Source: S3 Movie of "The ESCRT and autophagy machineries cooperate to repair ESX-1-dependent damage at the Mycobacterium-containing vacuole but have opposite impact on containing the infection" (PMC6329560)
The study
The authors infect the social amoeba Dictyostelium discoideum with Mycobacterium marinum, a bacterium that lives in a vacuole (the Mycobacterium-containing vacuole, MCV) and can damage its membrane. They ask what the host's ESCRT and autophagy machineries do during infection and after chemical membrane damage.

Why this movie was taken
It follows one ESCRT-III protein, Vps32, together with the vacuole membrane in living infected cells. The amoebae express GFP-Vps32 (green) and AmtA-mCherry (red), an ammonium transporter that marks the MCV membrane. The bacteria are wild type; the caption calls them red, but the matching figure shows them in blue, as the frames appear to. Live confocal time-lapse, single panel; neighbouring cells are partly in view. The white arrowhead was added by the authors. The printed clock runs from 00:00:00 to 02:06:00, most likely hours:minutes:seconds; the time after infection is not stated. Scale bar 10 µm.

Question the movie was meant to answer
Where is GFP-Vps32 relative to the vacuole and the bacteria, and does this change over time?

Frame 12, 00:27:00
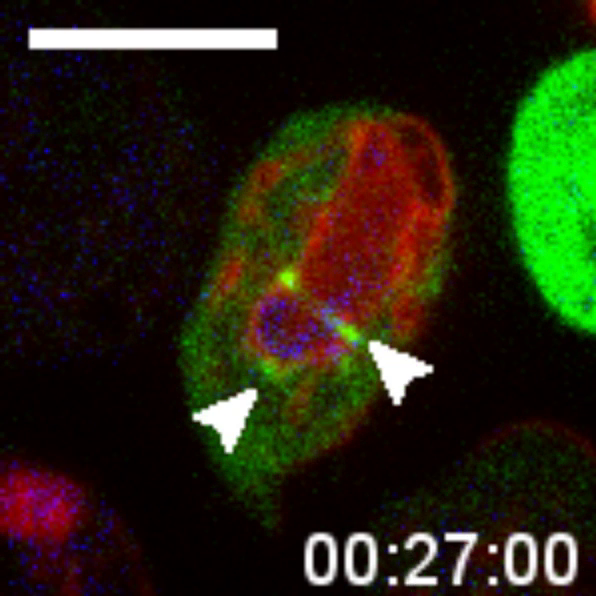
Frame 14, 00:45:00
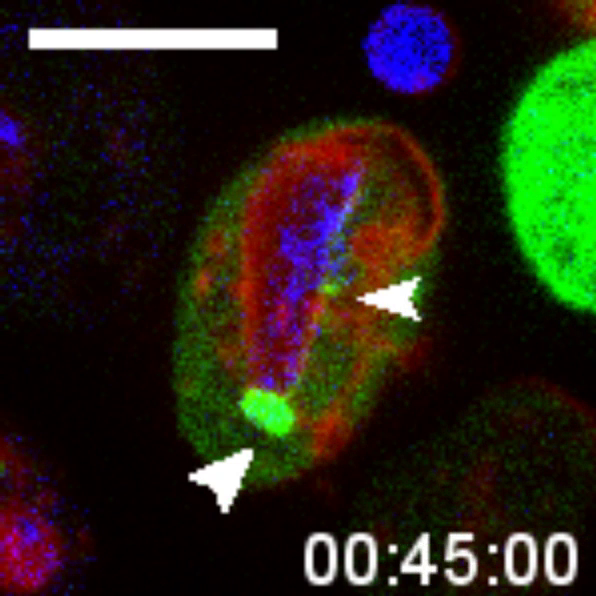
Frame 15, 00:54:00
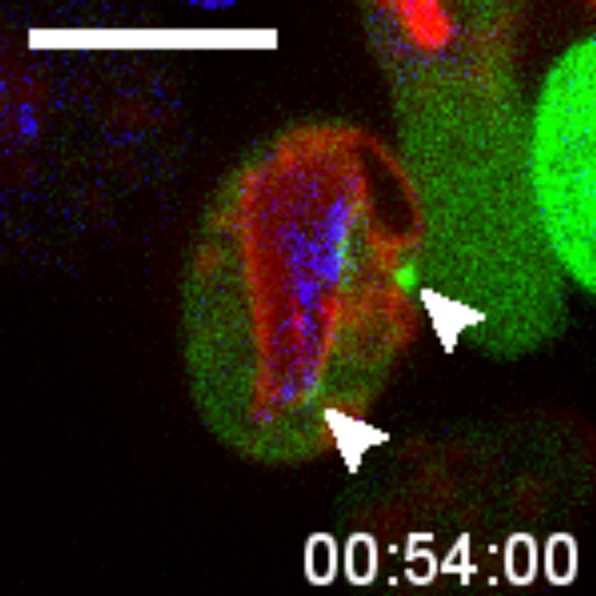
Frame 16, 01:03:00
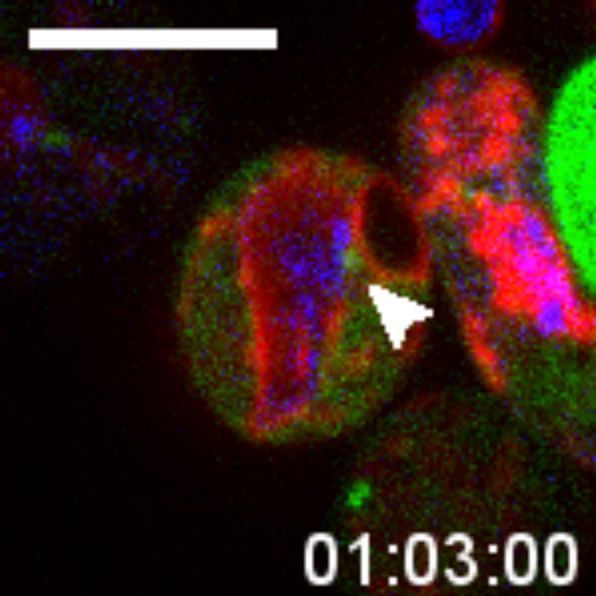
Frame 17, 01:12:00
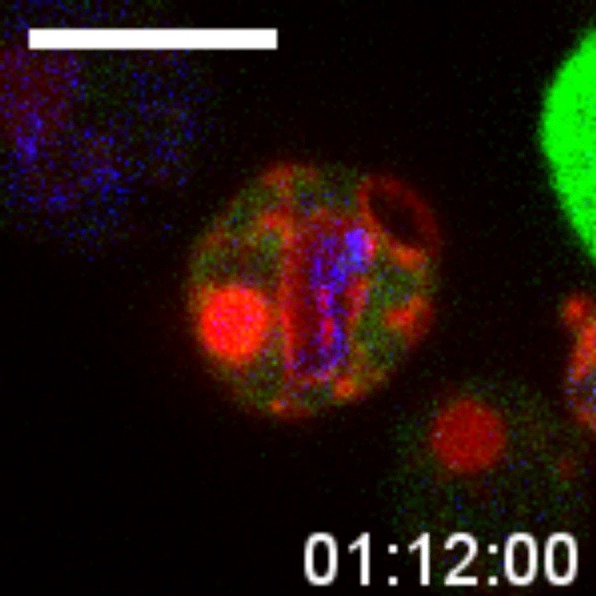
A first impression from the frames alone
Very thick, AmtA-poor GFP-Vps32 masses form and vanish within single nine-minute intervals. Seen: a roughly 2 µm patch fills part of the flank at 36 min and a cap of similar size covers the pole at 45 min. Both bulge into the cytosol and contain little AmtA; the cap is gone at 54 min. Known: ESCRT-III normally acts on necks tens of nanometres wide, and Vps4 takes its polymers apart. Inference: micrometre thickness suggests a three-dimensional assembly, such as many vesicles or folded membranes, a coat on exposed bacteria, or a reversible reporter condensate. The rapid loss argues against a permanent aggregate. Low AmtA could mean that the membrane there comes from another source or that AmtA is excluded. Saturation and focal drift limit the estimate of real thickness.

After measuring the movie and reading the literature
Large Vps32 patches flicker around the bacterial vacuole
In one infected amoeba the membrane-repair protein Vps32 gathers in micrometre-sized patches beside the bacterial vacuole and looks different in each frame, but the source paper already describes such patches and the movie cannot show that they truly vanish.

Vps32 is the ESCRT-III subunit that builds the repair polymer on damaged membranes. The first reader noticed that it gathers into two unusually thick masses that seem to appear and vanish between frames.

What cannot be tested comes first. There is no z-stack, unclipped signal, membrane dye or electron microscopy of these masses, so their structure, lifetime and mechanism are unknown. The evidence is one cell here and one in a second movie.

The masses are real: 2.3 µm² on the flank at frame 13 and 2.6 µm² at the pole at frame 14, followed by a body of 0.85 µm² at frame 18. More than half the pixels in the large masses are clipped, so thickness cannot be read. Their AmtA signal is low relative to the vacuole membrane but equal to or above nearby cytosol; it is not excluded. Blue signal is raised in all three, which hints at bacterial material in or beside them.

The disappearance is weaker. The frames look like single sections, Vps32 spots remain at frame 15, and a bright body is back at frame 18. The interval is unclear too: 9 min by clock, 4 min in the published figure.

The other infection movie, in maximum projection every 3 min, cuts both ways. Bright area rises nearly fivefold in one step and falls 3.5-fold in another, so rapid change is real; yet one body stays above 1 µm² from 33 to 48 min. The four frames with bodies of at least 2 µm² show a horseshoe, lobes or a ring, but smaller bodies at 45 and 48 min look compact, and none is as large as in S3. A clipped patch or collar is the most economical reading of S3, but it is inference.

The source paper already reports the phenomenon: patches of several micrometres, rings, AmtA gaps beneath patches, and assembly on the vacuole lasting several minutes. Figure 3C points arrowheads at these very masses. Its electron microscopy shows compact dense material at escape sites that the authors suggest may include ESCRT. A 2026 study tracking 140 vacuoles every 5 min with chromosomally expressed reporters describes Vps32 dots, patches and full coating as extremely dynamic. That weakens, without excluding, an overexpression aggregate.

What remains open is whether the thickest patches are membrane clusters, coated bacterial poles or protein-rich plugs. Unsaturated volumes every 10-20 s and correlative tomography would decide; this movie cannot.

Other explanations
1. A body leaving the plane rather than disassembling (about 40% for the disappearance; compatible with the best explanation). For: areas of 2.3 and 2.6 µm² lie 5.2 µm apart in successive frames (computed from a check centroids); a bright body returns at frame 18; z-slices are generally 1-1.5 µm apart; in S2 projections a body of at least 1 µm² persists over 6 consecutive frames, 33-48 min. Against: S2 bright area also drops 3.5-fold in one 3-min step (0-3 min), and the frame 13 mass is continuous with a flank line of Vps32.
2. Amorphous protein-rich material at escape sites (about 15%). For: Fig 1D-E show a compact electron-dense mass not separated by any membrane, and the authors speculate that ESCRT may be in it. Against: never correlated with Vps32; its turnover is unknown.
3. Vesicle cluster or folded membrane from another source (about 10%). Slightly raised red is compatible; untested.
4. Reversible condensate or aggregate of an overexpressed reporter (about 5-10%). For: plasmid-borne GFP-Vps32; RFP-Vps32 puncta before LLOMe. Against: ESX-1-dependent structures with Tsg101, Vps32 and Vps4; dynamic patches with chromosomally expressed reporter. That line is not shown to be an endogenous-level tag, so this is not excluded.
5. Pure artefact: rejected; the masses are in the published figure, though clipping enlarges them.

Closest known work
Nearest: PMC6329560 (source, opened): the same cell and masses, called micrometre patches and rings.
PMC13712727 (opened, text only): GFP-Vps32 and mCherry-Atg8A from chromosomal loci, imaged every 5 min, 140 vacuoles tracked; 'extremely dynamic' dots, patches and full coating, with small patches becoming larger structures. Differs: no AmtA in that experiment as read, no question of thickness.
PMC6282207 (opened): ESX-1-dependent CHMP1A and CHMP4B on M. tuberculosis phagosomes, fixed cells; no dynamics in passages read.
PMC10181826 (opened): GFP-Vps32 on damaged endolysosomes and TrafE; no micrometre masses in passages read.
PMC10653851 (opened): OSBP8-positive ER membranes capping the vacuole; different protein.
PMC10686833 (abstract only): stress-granule plugs; different assembly.
Left as new: only the unanswered question of what the thickest patches are made of, which the movie does not resolve.

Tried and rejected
Repeated frames: rejected. GFP bleed-through as source of the red: not supported, saturated neighbour red is 8-9, but clipping hides true brightness, so not fully excluded. AmtA excluded below cytosol level: rejected. Cytosolic GFP depletion: uninformative, cytosolic green 71 and 63 at frames 13-14 against 58-82 at 15-16, and segmentation includes neighbours in some frames. Lifetime in minutes: not measurable. All bodies being rings: rejected, S2 bodies at 45 and 48 min look compact. Uniformly rapid loss: not supported, one S2 body stays at least 1 µm² for 33-48 min.

